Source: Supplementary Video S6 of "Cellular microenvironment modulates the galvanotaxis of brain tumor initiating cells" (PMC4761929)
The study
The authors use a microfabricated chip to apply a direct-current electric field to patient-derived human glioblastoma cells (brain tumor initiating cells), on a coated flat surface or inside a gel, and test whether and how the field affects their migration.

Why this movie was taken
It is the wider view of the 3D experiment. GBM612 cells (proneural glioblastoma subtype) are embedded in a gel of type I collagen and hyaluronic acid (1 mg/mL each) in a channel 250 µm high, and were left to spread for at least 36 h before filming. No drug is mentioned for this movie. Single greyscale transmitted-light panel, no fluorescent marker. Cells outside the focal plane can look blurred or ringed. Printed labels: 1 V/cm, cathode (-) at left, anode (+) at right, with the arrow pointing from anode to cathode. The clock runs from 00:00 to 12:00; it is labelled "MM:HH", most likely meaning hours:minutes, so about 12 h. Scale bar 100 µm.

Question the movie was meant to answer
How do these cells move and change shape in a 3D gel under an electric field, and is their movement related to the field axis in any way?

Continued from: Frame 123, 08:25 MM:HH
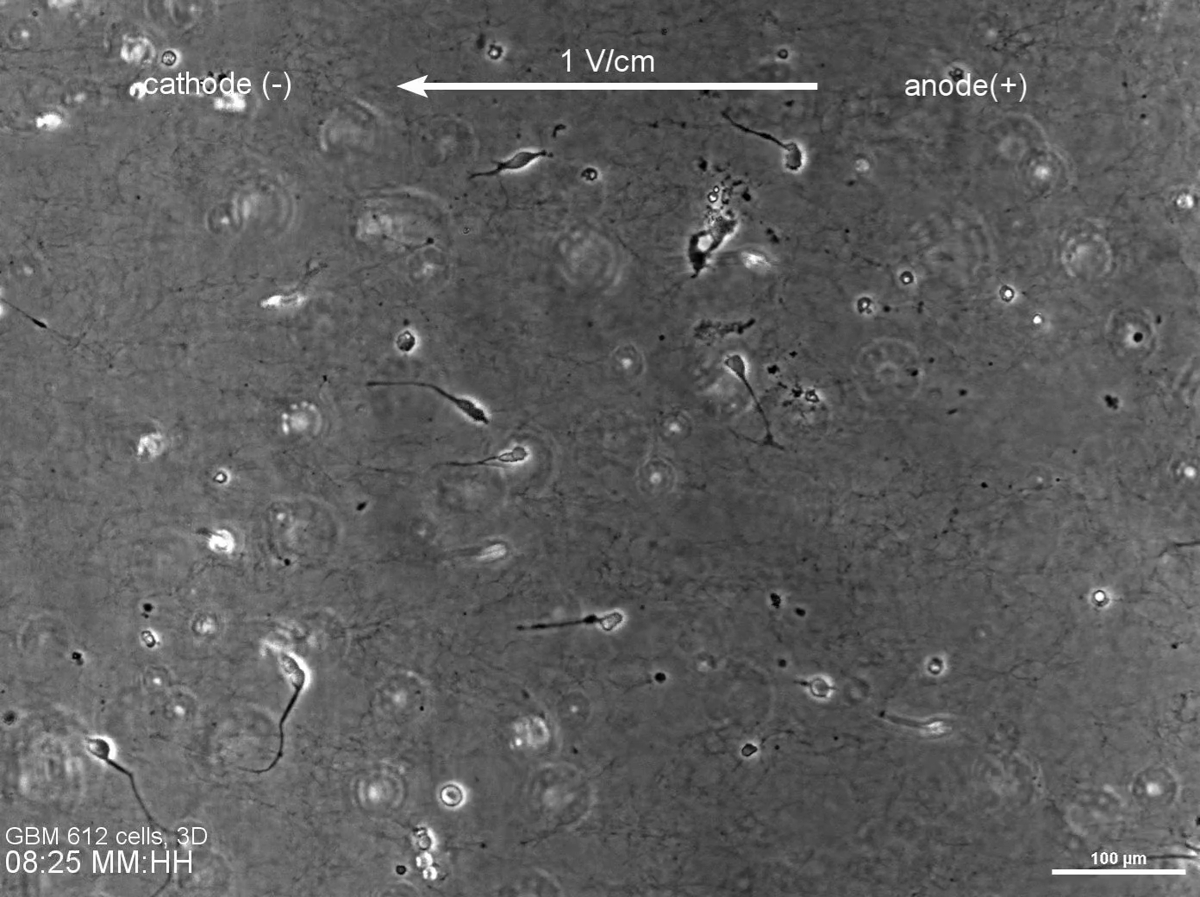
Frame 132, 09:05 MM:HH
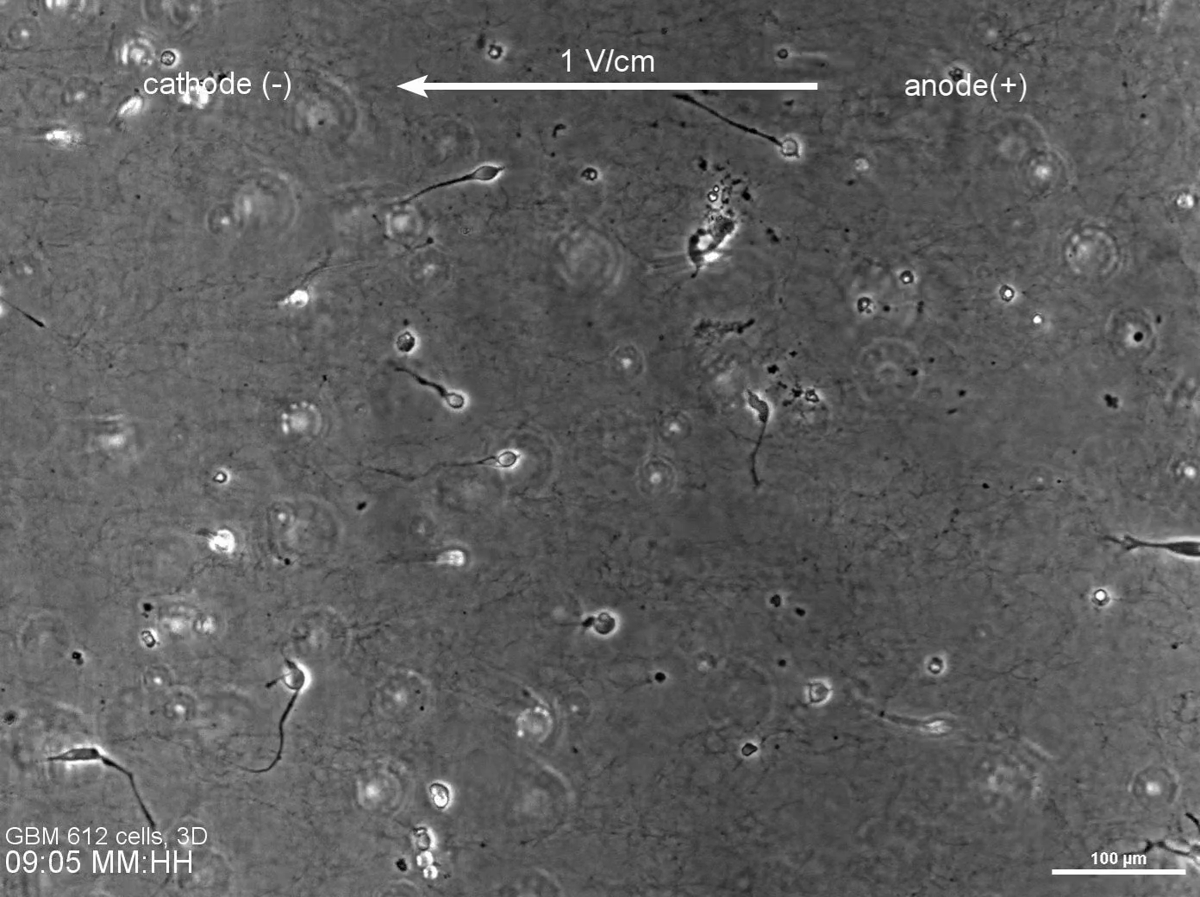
The cathodal bias persists as cells repeatedly rebuild their fronts. The lowest cell near the cathode, which had slipped back, regrows a protrusion of about 30–40 µm toward the cathode, and its soma follows by about 15 µm while its anodal process stays anchored. Its neighbour sprouts a short cathodal spike from its soma, perhaps starting the same switch.

High in the field, the spindle's tip gains about 65 µm and its soma 25 µm. In the central group, the lower cell extends about 60 µm cathodeward before much soma movement, while the upper withdraws its tip and rounds. Another cell low in the field loses most of its cathodal process, so protrusions still fail often. The cell above the group advances about 35 µm, but its process swings from obliquely anodal to across the field.

Low down, the cell that rounded at 04:30 and has stayed in place for four hours now appears to divide. It still shows a dark central bar, compatible with a metaphase plate, at 08:30, and five minutes later it is cleft into two similar round lobes, as in cytokinesis. The lobes then overlap and come apart again, so they remain close together and full separation is not shown.

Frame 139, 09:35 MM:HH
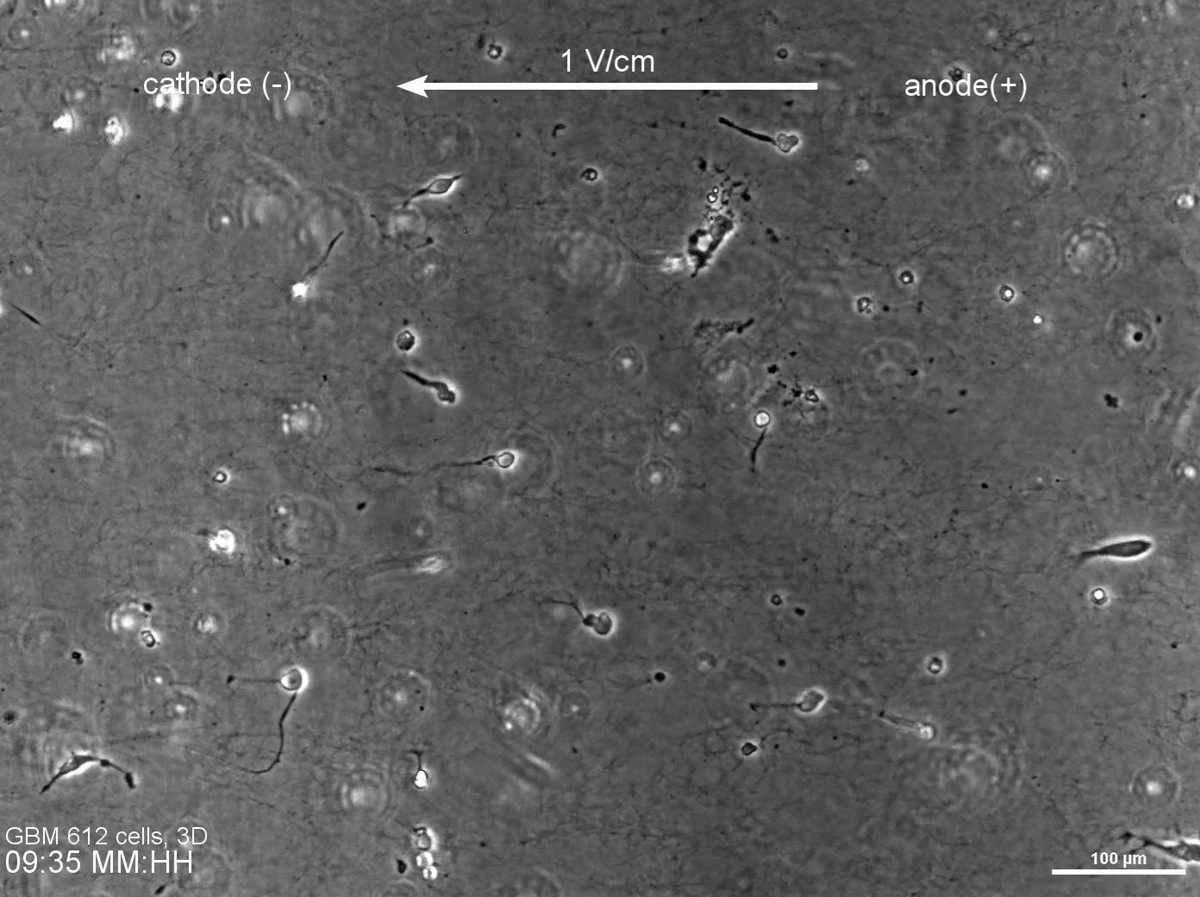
Several cells whose cathodal fronts had collapsed now rebuild them toward the cathode, supporting a cue that still biases protrusion restart after 9.5 hours. Low in the field, two rounded cells each send out a cathodal process, gaining roughly 30–45 µm while their somata barely move. Near the cathode, the short spike lengthens by about 30 µm, so it was indeed a new front, yet that cell's old process stays anchored. The lowest cell there withdraws its anodal process by about 35 µm and lengthens its cathodal one, probably as rear adhesions release.

Transport proceeds elsewhere: the high-field spindle's soma slides about 30 µm toward a fixed tip, and a cell entering from the anodal side advances its tip about 25 µm, losing its fork.

Among the exceptions, the bright cell's long anodal process shortens and turns more across the field, and the cell under the arrow's anodal end retracts its process by about 35 µm. The two lobes of the divided cell stay paired, shift about 20 µm obliquely cathodeward and overlap into one outline, from which a short process grows across the field. At least one daughter is therefore probably spreading again.

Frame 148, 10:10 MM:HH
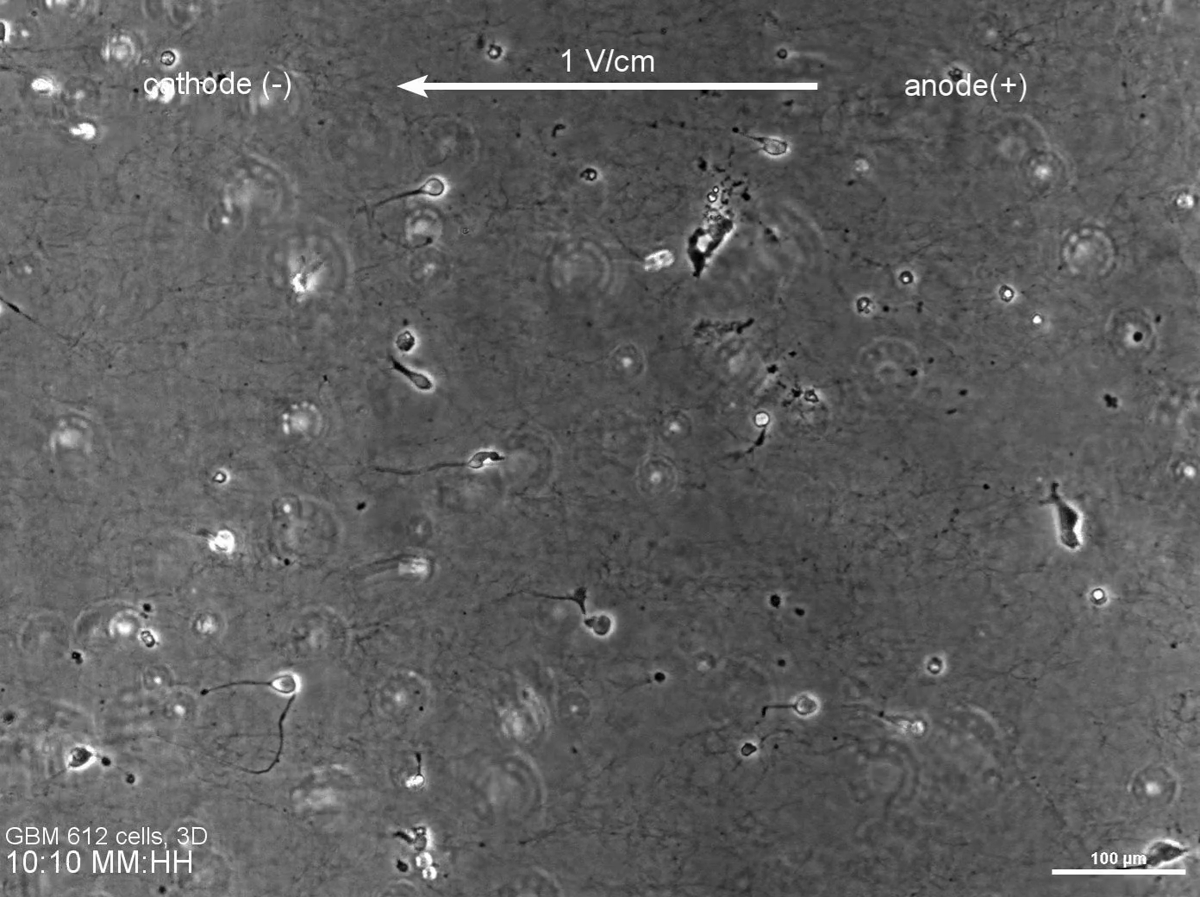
The cathodal bias continues after 10 hours, now mainly as somata moving into anchored fronts. Just cathodal of mid-field, two somata slide about 15–20 µm cathodeward while their process tips hold or gain slightly. High in the field, the spindle instead withdraws its rear, rounds its soma and gains about 30 µm at its tip, so rear release and protrusion can precede nuclear transport.

The spindle near the anode shows how a route can change: its front bends across the field, its body compacts as it follows, then it re-elongates almost perpendicular to the field, having still moved about 40 µm cathodeward. A fibre or pore probably steered it.

The bright cell loses its opposing anodal process. The lowest cell near the cathode loses its cathodal process and rounds, so its apparent repolarisation did not last; its anodal process collapses into two beads on a thread, about 20 and 40 µm from the soma, so some of the rear stays stuck to the matrix. Its neighbour lengthens its cathodal process by about 20 µm, yet the old one stays anchored. The divided cell again shows two bodies side by side. Below the central group, a process extends and swells partway along while its soma stays put.

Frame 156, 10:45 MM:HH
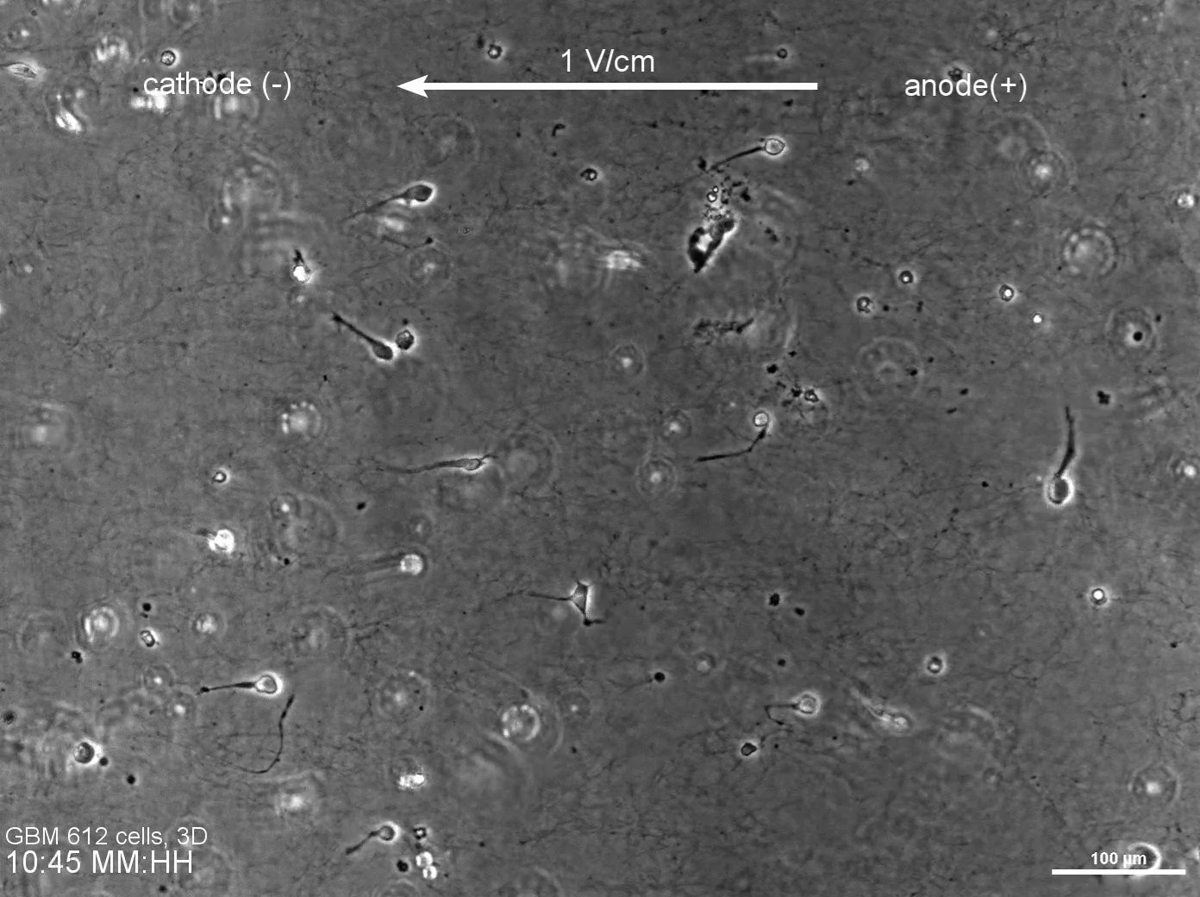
The cathodal bias holds, with protrusion and nuclear transport still out of step. Low in the central area, the swelling in the bent process now proves to be where the soma goes: the soma flows about 25 µm into it and becomes triangular, while the cathodal tip stays fixed and a short rear tail remains. The process probably widens ahead of the nucleus, easing its passage around the bend.

Just cathodal of mid-field, one cell extends its tip about 55 µm obliquely cathodeward and its soma follows by about 30 µm; it shifts from spindle to round-bodied as its rear is drawn in. Below the arrow's anodal end, the cell that had lost its process regrows one, about 45 µm long and obliquely cathodeward.

Near the cathode, the two-process cell moves its soma about 13 µm cathodeward, and its old process loses its visible link, probably torn off under tension, though a strand too thin to resolve may persist. The cell near the anode instead migrates across the field behind a long process, probably along a fibre.

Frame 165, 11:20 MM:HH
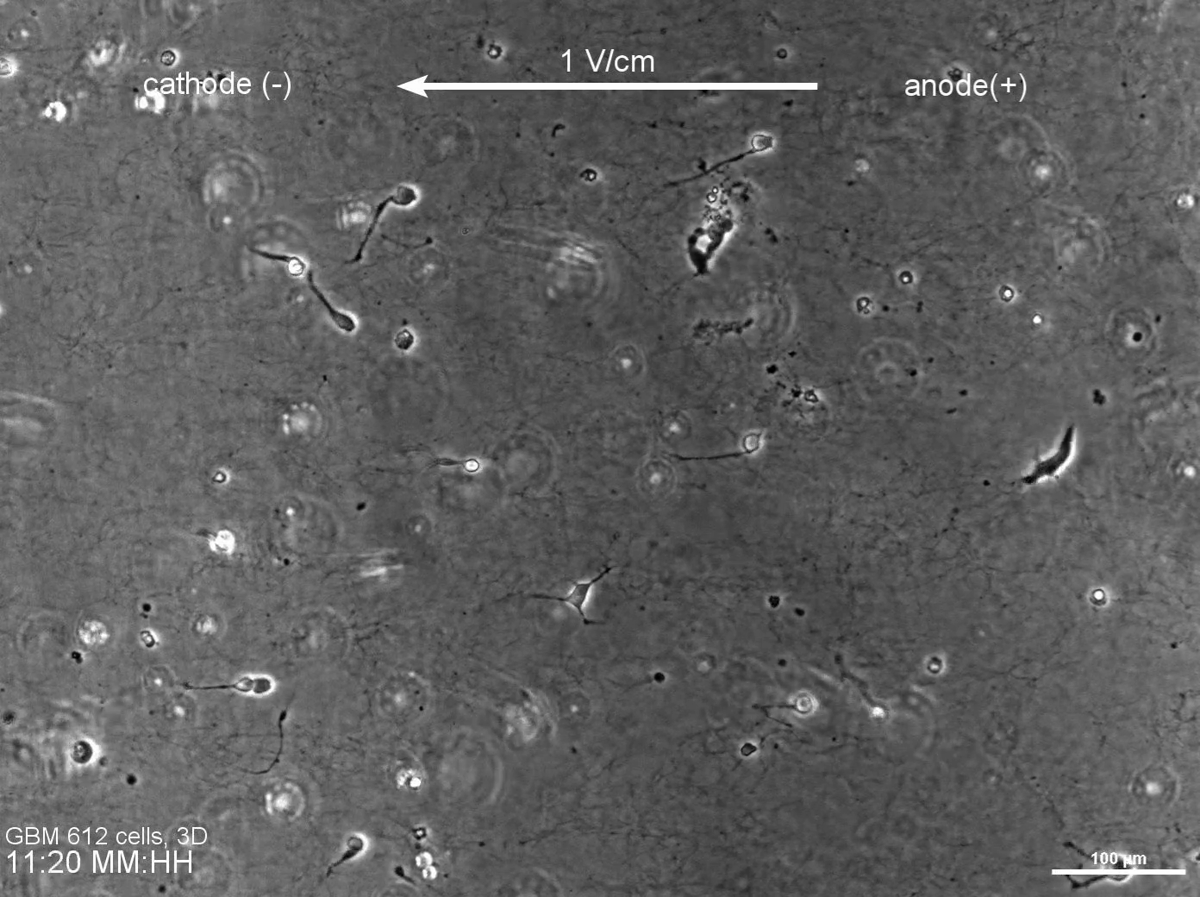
The cathodal bias persists past 11 hours, with fronts still being rebuilt toward the cathode. Just cathodal of mid-field, a compact cell grows a cathodal process of about 35 µm while its neighbour advances tip and soma together by about 35 µm, almost reaching it. Low down, another cell shifts its soma about 25 µm and its tip similarly. Below the arrow's anodal end, a tip gains about 35 µm with its soma lagging.

Local steering continues: one high-field cell replaces its front with a steep, obliquely cathodal process about 60 µm long. The bent cell near mid-field straightens its process as its soma swings into line, consistent with tension. The triangular cell lengthens a third, anodal process and stalls, perhaps held by opposing adhesions, while the central spindle shortens its front and rounds.

Near the anode, the soma moves into its cross-field process, leaving a pointed, obliquely cathodal end that could be a tail or a new front. Near the cathode, the old process stays behind and its free end recoils slightly, supporting detachment.

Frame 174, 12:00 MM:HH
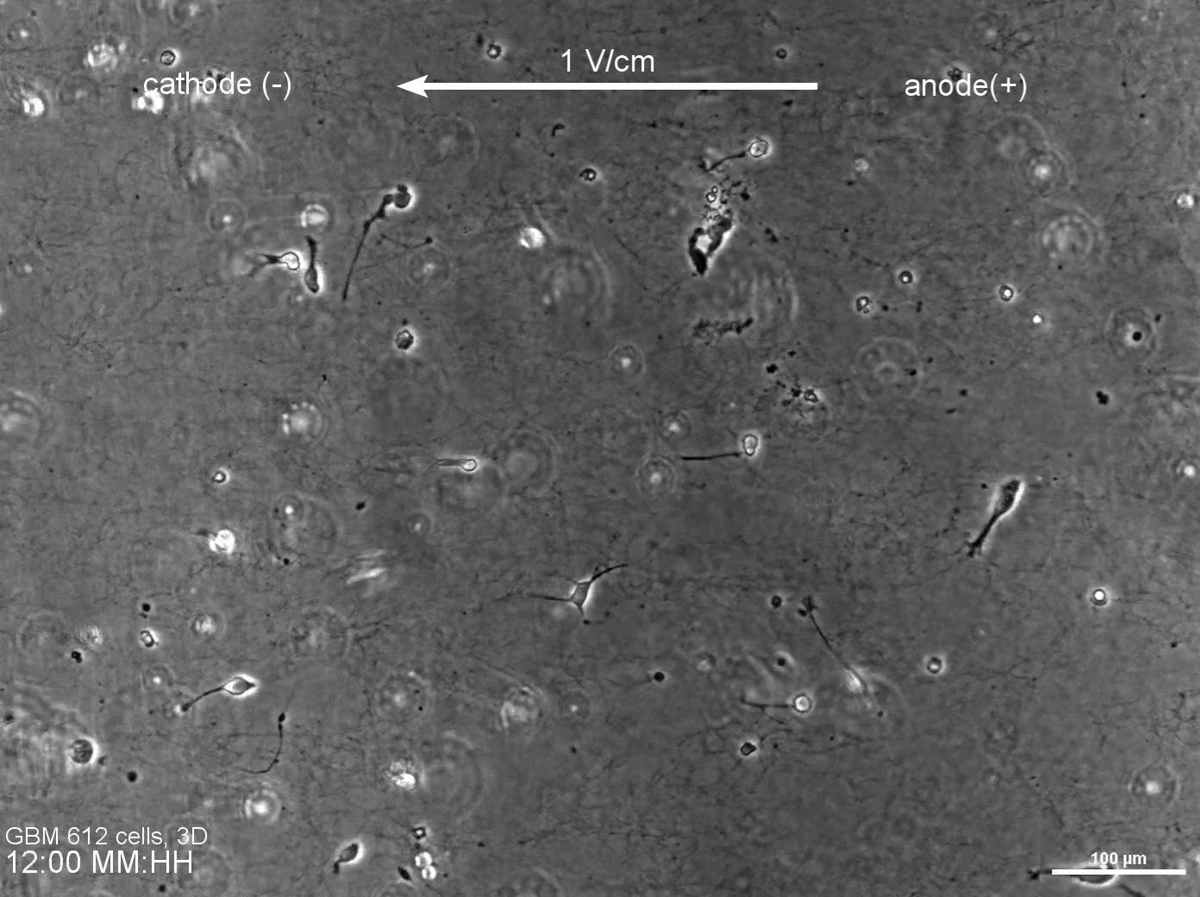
The cathodal bias lasts to the end of the recording at 12 hours, and most clearly in the cell near the anode. Its pointed cathodal end was a new front, not a tail: it forks briefly, resolves into one process, and extends about 60 µm obliquely cathodeward with the soma following by about 45 µm. Low in the field, another cell gains about 45 µm at its tip and 30 µm at its soma, also obliquely.

Local cues still set routes. Just cathodal of mid-field, one cell's front meets its neighbour's soma, slides past and swings across the field; its soma follows by about 35 µm, suggesting contact steering without lasting adhesion. The cell above extends about 30 µm, its process becoming beaded.

Not every cell advances: the triangular cell lengthens its anodal process and stalls, and the cell under the arrow's anodal end withdraws its front by about 25 µm. The field thus appears to bias repeated front choice rather than dictate paths, though without a no-field control shown, this remains an inference.

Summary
These glioblastoma cells migrate through the collagen–hyaluronic acid gel in a two-step cycle. A thin process extends and anchors, then the soma slides into it, probably pulled by actomyosin contraction, although how far nuclear movement needs myosin II differs between glioma lines [PMC3972233]. Rear withdrawal and brief rounding often accompany this, and cells cycle out of step. From 00:00 to about 01:15, cells mostly follow their existing polarity, with movement toward both electrodes and only a slight cathodal excess. The cathodal trend grows from about 03:05 to 04:30 and persists to 12:00. Fronts collapse often, yet many re-form toward the cathode (08:25, 09:35), and at 06:15 a forked cell keeps its cathodal branch. The field therefore probably biases repeated front choice rather than fixing a lasting polarity. Existing adhesions, neighbouring cells and probably fibres still shape routes: some cells travel across the field, stall or move anodeward. One cathodeward migrant rounds at 04:30, stays put for four hours and cleaves into two lobes at 08:35, so cells also stop here to divide. Several rounded cells never visibly migrate.

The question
The movie answers this largely. Cells move as elongated, sometimes branched cells with leading processes, and their net movement becomes biased toward the cathode. Among moving cells, about 60% of steps along the field go cathodeward in the first hour and about 70–85% after 03:35, with mean drift rising from about 3 to 10 µm per hour. The gel itself shifts only about 4 µm in 12 hours, so gel drift does not explain this. In the same study's movie of GBM612 on a coated flat surface, steps run mainly anodeward, so the cathodal heading is unlikely to be passive transport and depends on the surroundings. In its 3D movie with a PI3K inhibitor, the cathodal drift is about half as large, which fits an active response, though cell density and gel may differ. The bias is incomplete: cells near the cathode keep anodal processes for hours, one cell above the central group moves anodeward (06:15–08:25), and at 12:00 some fronts lie across the field. Without a no-field 3D control or field reversal, the movie cannot prove causation or reveal the sensor.

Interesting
First, the bias builds up over about 4 hours, and cells with long anchored anodal processes respond last (05:40–09:35). Old adhesions may limit repolarisation. One cell entered the central group anodeward, rounded, and left cathodeward by 03:35, so rounding may help a reset. I am moderately sure of the slow rise but less sure of its cause. Reversing the field, with or without blocking integrin or CD44, and timing each cell's switch would test it.

Second, one process swells ahead of the soma, which then flows into the swelling (10:10–10:45). In migrating cortical interneurons each nuclear step likewise starts with a swelling in the leading process and ends with the soma moving into it [PMC7642122]. My confidence is low to moderate, since it rests on one clear case. Labelling nucleus, centrosome and myosin II, then inhibiting myosin, would test it.

Third, cells handle an unwanted process in different ways. One appears to reel a long branch back around a corner along a tether too thin to see (01:30–02:25). Near the cathode, one cell leaves its old process behind (10:45–12:00) and another leaves two beads of its process on the matrix (from 10:10). Adhesion strength may decide whether a rear is recovered or abandoned. I am moderately confident, although a thin link may persist. Membrane labelling with confocal imaging would show whether pieces separate, and traction measurements whether tension precedes the break.

